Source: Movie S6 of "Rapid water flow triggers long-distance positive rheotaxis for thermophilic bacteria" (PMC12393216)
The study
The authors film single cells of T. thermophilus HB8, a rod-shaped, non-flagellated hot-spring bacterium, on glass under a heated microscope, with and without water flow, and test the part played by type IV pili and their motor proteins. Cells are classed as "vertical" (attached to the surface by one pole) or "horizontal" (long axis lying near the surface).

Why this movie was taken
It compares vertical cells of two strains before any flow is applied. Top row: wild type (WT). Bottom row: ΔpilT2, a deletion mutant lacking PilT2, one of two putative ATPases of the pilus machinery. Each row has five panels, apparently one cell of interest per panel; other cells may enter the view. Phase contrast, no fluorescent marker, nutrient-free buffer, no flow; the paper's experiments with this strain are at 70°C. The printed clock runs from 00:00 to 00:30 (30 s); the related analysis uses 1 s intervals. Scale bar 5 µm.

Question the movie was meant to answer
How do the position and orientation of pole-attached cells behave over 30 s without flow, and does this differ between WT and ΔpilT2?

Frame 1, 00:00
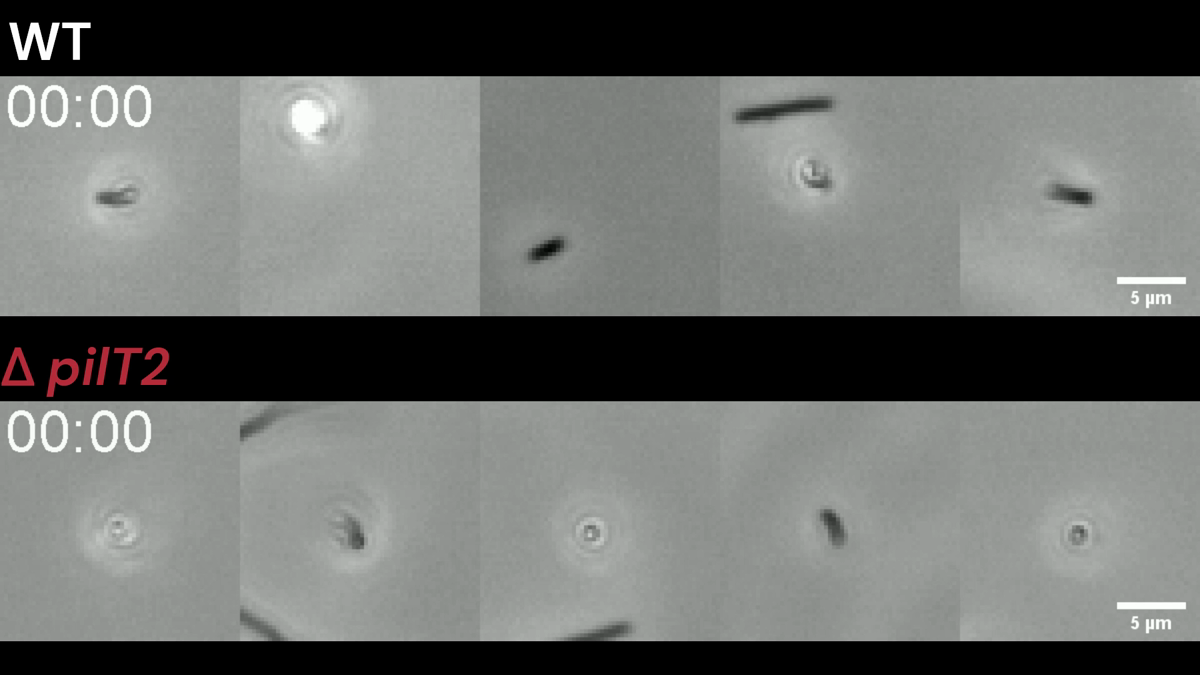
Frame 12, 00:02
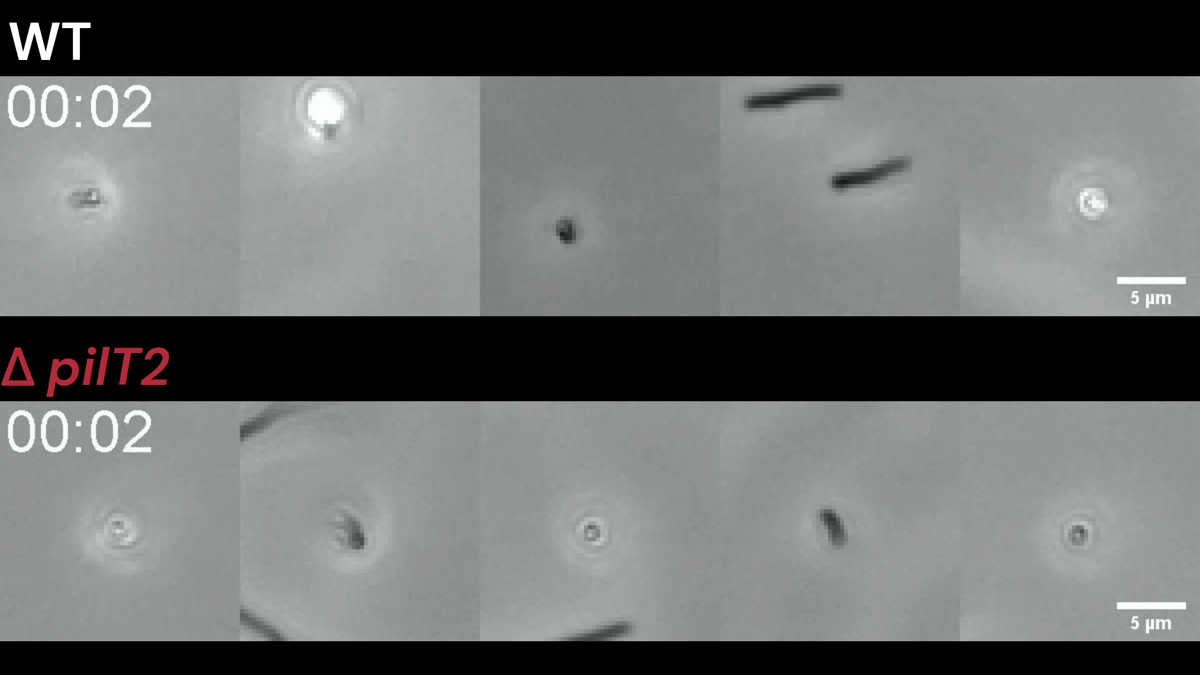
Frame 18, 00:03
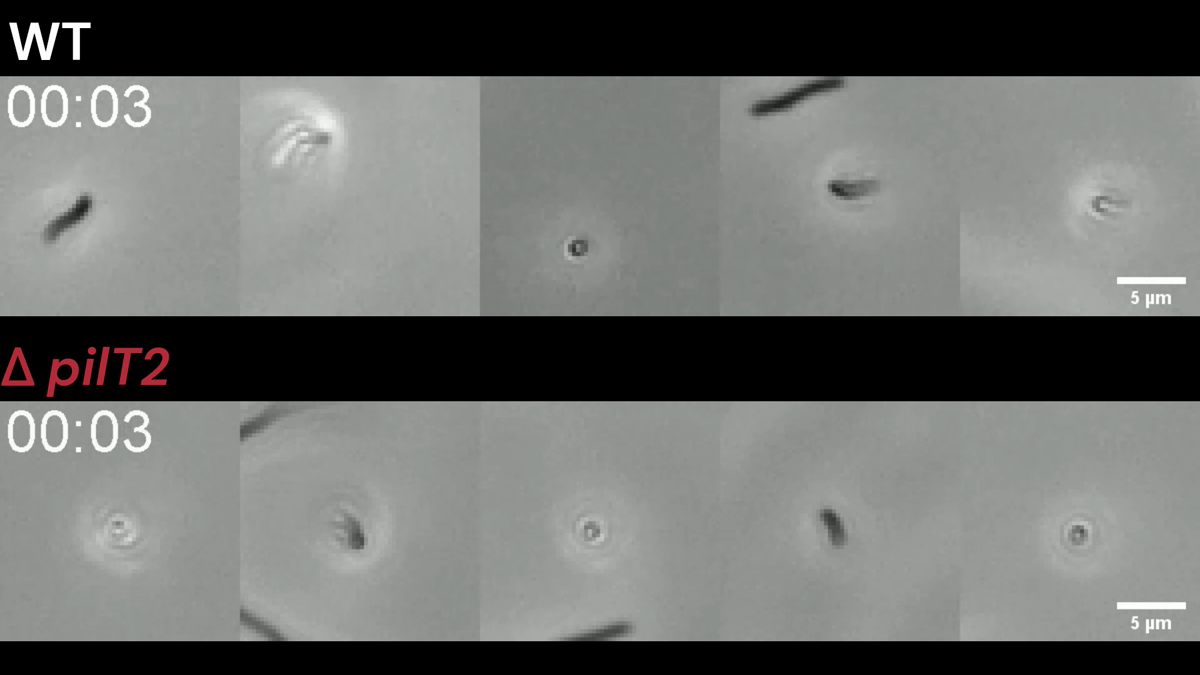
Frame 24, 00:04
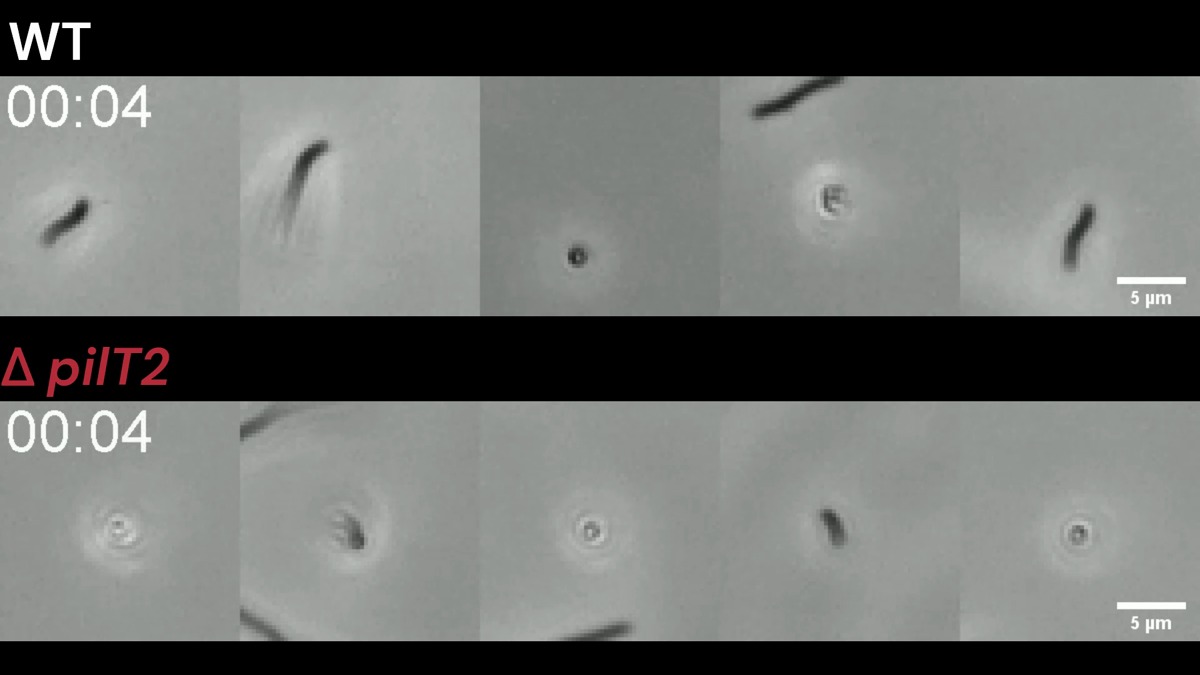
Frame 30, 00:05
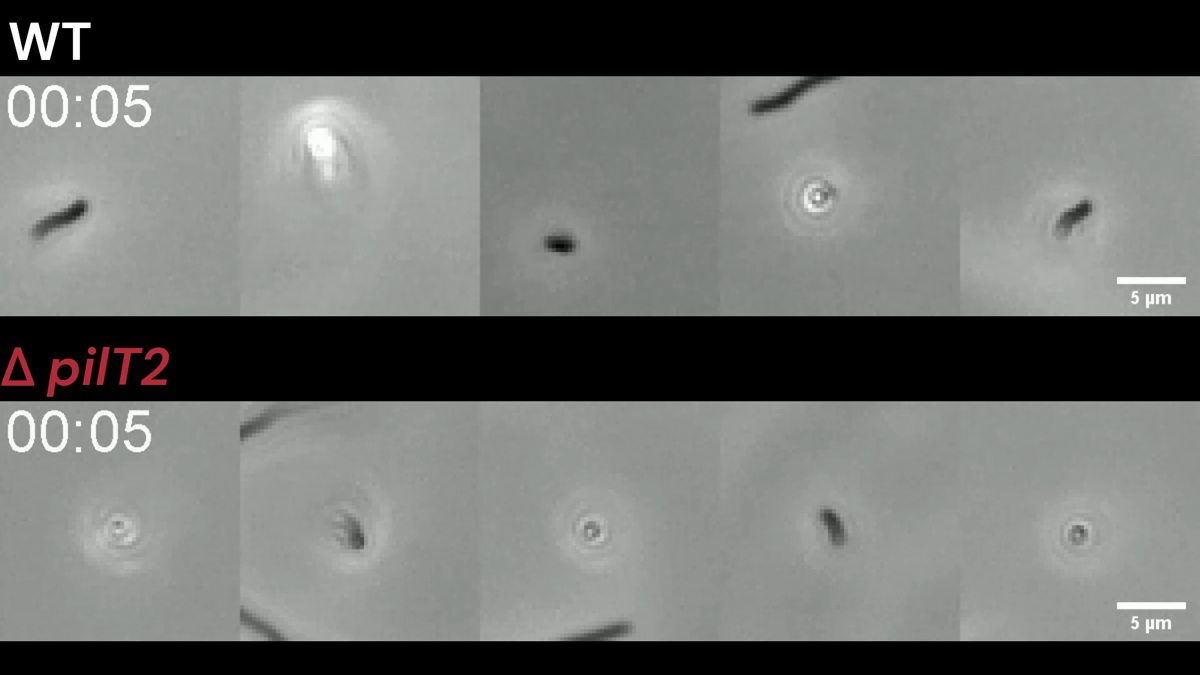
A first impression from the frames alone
ΔpilT2 cells hold even intermediate leans for 30 s, as if clamped rather than loosely hinged. Seen: the upright cells and the two leaning cells keep nearly the same place and angle throughout; only the third tilts slightly. Established: a micrometre-sized rod on a free hinge in hot, thin water should swing thermally by an easily visible angle within seconds. Inference: losing PilT2 may leave the hold stiffer as well as under-powered, for example through many unretracted pili, direct pole adhesion, or balanced steady tension from PilT1. A rigid hold at an intermediate angle implies several contacts or a broad contact, not one thread. Poor cell health and selection of still cells remain open.

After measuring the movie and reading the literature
Mutant cells lean motionless; paper already reports stiffness
Hot-spring bacteria lacking the pilus protein PilT2 mostly stay frozen on one end, even when leaning, while normal cells swing about; the source paper already reports this as immobility and a roughly 500-fold stiffer hold.

Most, but not all, of the ΔpilT2 cells standing on one pole are motionless, and the leaning ones hold their lean. In this movie 3 of 5 sit at the noise floor, including both leaning cells, whose axes vary by 0.3 and 1.0 degrees over 30 s; injected rotations of 1-10 degrees were recovered. The third cell wobbles by up to 355 nm early on and the first creeps, so "all five" is too strong. All five wild-type panels change from second to second.

Movie S5 agrees. Before flow, 5 of 6 ΔpilT2 cells are still, and 2 of 3 leaning ones hold their angle; the other varies by 15 degrees. Over both movies that is 4 of 5 leaning cells. At rest this is not special to PilT2: 5 of 5 sampled ΔpilT1 cells and at least 1 of 2 double-mutant cells are also still.

For those four leaning cells a free hinge is excluded, since a free rod should swing tens of degrees per second. How stiff the hold is, and what makes it, was not tested. A hold by many slowly cycling pili is the likeliest cause. It rests on the authors' pilus counts, bead speeds and detachment forces, not on this movie. Direct pole adhesion, poor health and selection remain open.

When flow starts in S5, 5 of 6 ΔpilT2 cells keep their pose for three minutes and one turns late, whereas 5 of 5 sampled ΔpilT1 cells end up lying along the flow. That would fit a stronger anchor in ΔpilT2, but there is one field per strain and the ΔpilT1 cells look longer, so they feel more torque.

The source paper already has the main point. It cites this movie for "immobilized" cells, plots the free pole for 15 cells, gives an apparent spring constant about 500 times wild type, and explains it by multiple pili. Fig S6, which treats ΔpilT1 and the double mutant, could be read only as a legend. The group's review and work on multiple tethers in other bacteria make the idea familiar.

What is left is a small refinement: the text says "upright" and the simulation peaks near upright, yet individual cells rest at different fixed leans. Per-cell analysis of the authors' deposited data, fast tracking and length-matched ΔpilT1 cells would be the next tests.

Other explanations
1. General loss of pilus turnover, not PilT2-specific, explains the no-flow stillness (about 65%; compatible with the anchor). For: 5 of 5 ΔpilT1 cells and at least 1 of 2 double-mutant cells still. Against it as the whole story: ΔpilT1 cells lie down under flow, 5 of 6 ΔpilT2 cells do not, though cell length is a confound.
2. Direct adhesion of pole or envelope after pili raise the cell (about 15%). For: fixed leans look like a broad contact. Against: ΔpilA cells do not stand; glass was BSA-coated. Not excluded.
3. Dead, sick or selected cells (about 10%). For: hand-picked, no viability test. Against: 15-cell pool is also tight; 1 of 6 S5 cells reorients late and cell 3 in S6 moves, which does not prove life.
4. Cell lying partly on the glass (about 10% for cell 4, which is short and dark; lower for cell 2, which has a defocus fan).
5. Repeated still or display artefact (under 2%).

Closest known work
Nearest: PMC12393216 (opened), the source itself: same movie, same immobility, same conclusion of a stiffer multi-pilus hold. Left over as new: only the explicit note that single cells hold different fixed leans (4 of 5).
PMC12024867 (passages opened): the review attributes flapping to PilT1 and PilT2 in a multi-pilus tug-of-war; no lean analysis in those passages.
PMC5491521 (passages opened): confined Brownian motion of adhering cocci through multiple reversible tethers, smaller vibration with stronger adhesion; no rods, leans or pilus motors.
PMC6581867 (passages opened): Caulobacter Tad pili raise cells to about 60-75 deg under flow; different pilus, no freezing after motor loss in those passages.
PMC6762196, PMC11960060: openings only, background on PilU and hyperpiliation.

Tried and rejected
Dropped: "all five clamped" (3 of 5); "specific to PilT2" at rest; "free hinge"; "repeated still". My first report said flow in S5 could not be used because of focus shifts; direct frames and axis angles with horizontal cells as controls (SD 0.1-0.5 deg) do support its use, while raw correlation falls even in stuck cells (0.45-0.97) and is weak evidence alone. Also failed: moment angle on ring images, the blob angle for the ΔpilT1 (163,95) window, which probably caught a neighbouring filament before flow, WT moment tracking, and a script with a syntax error.

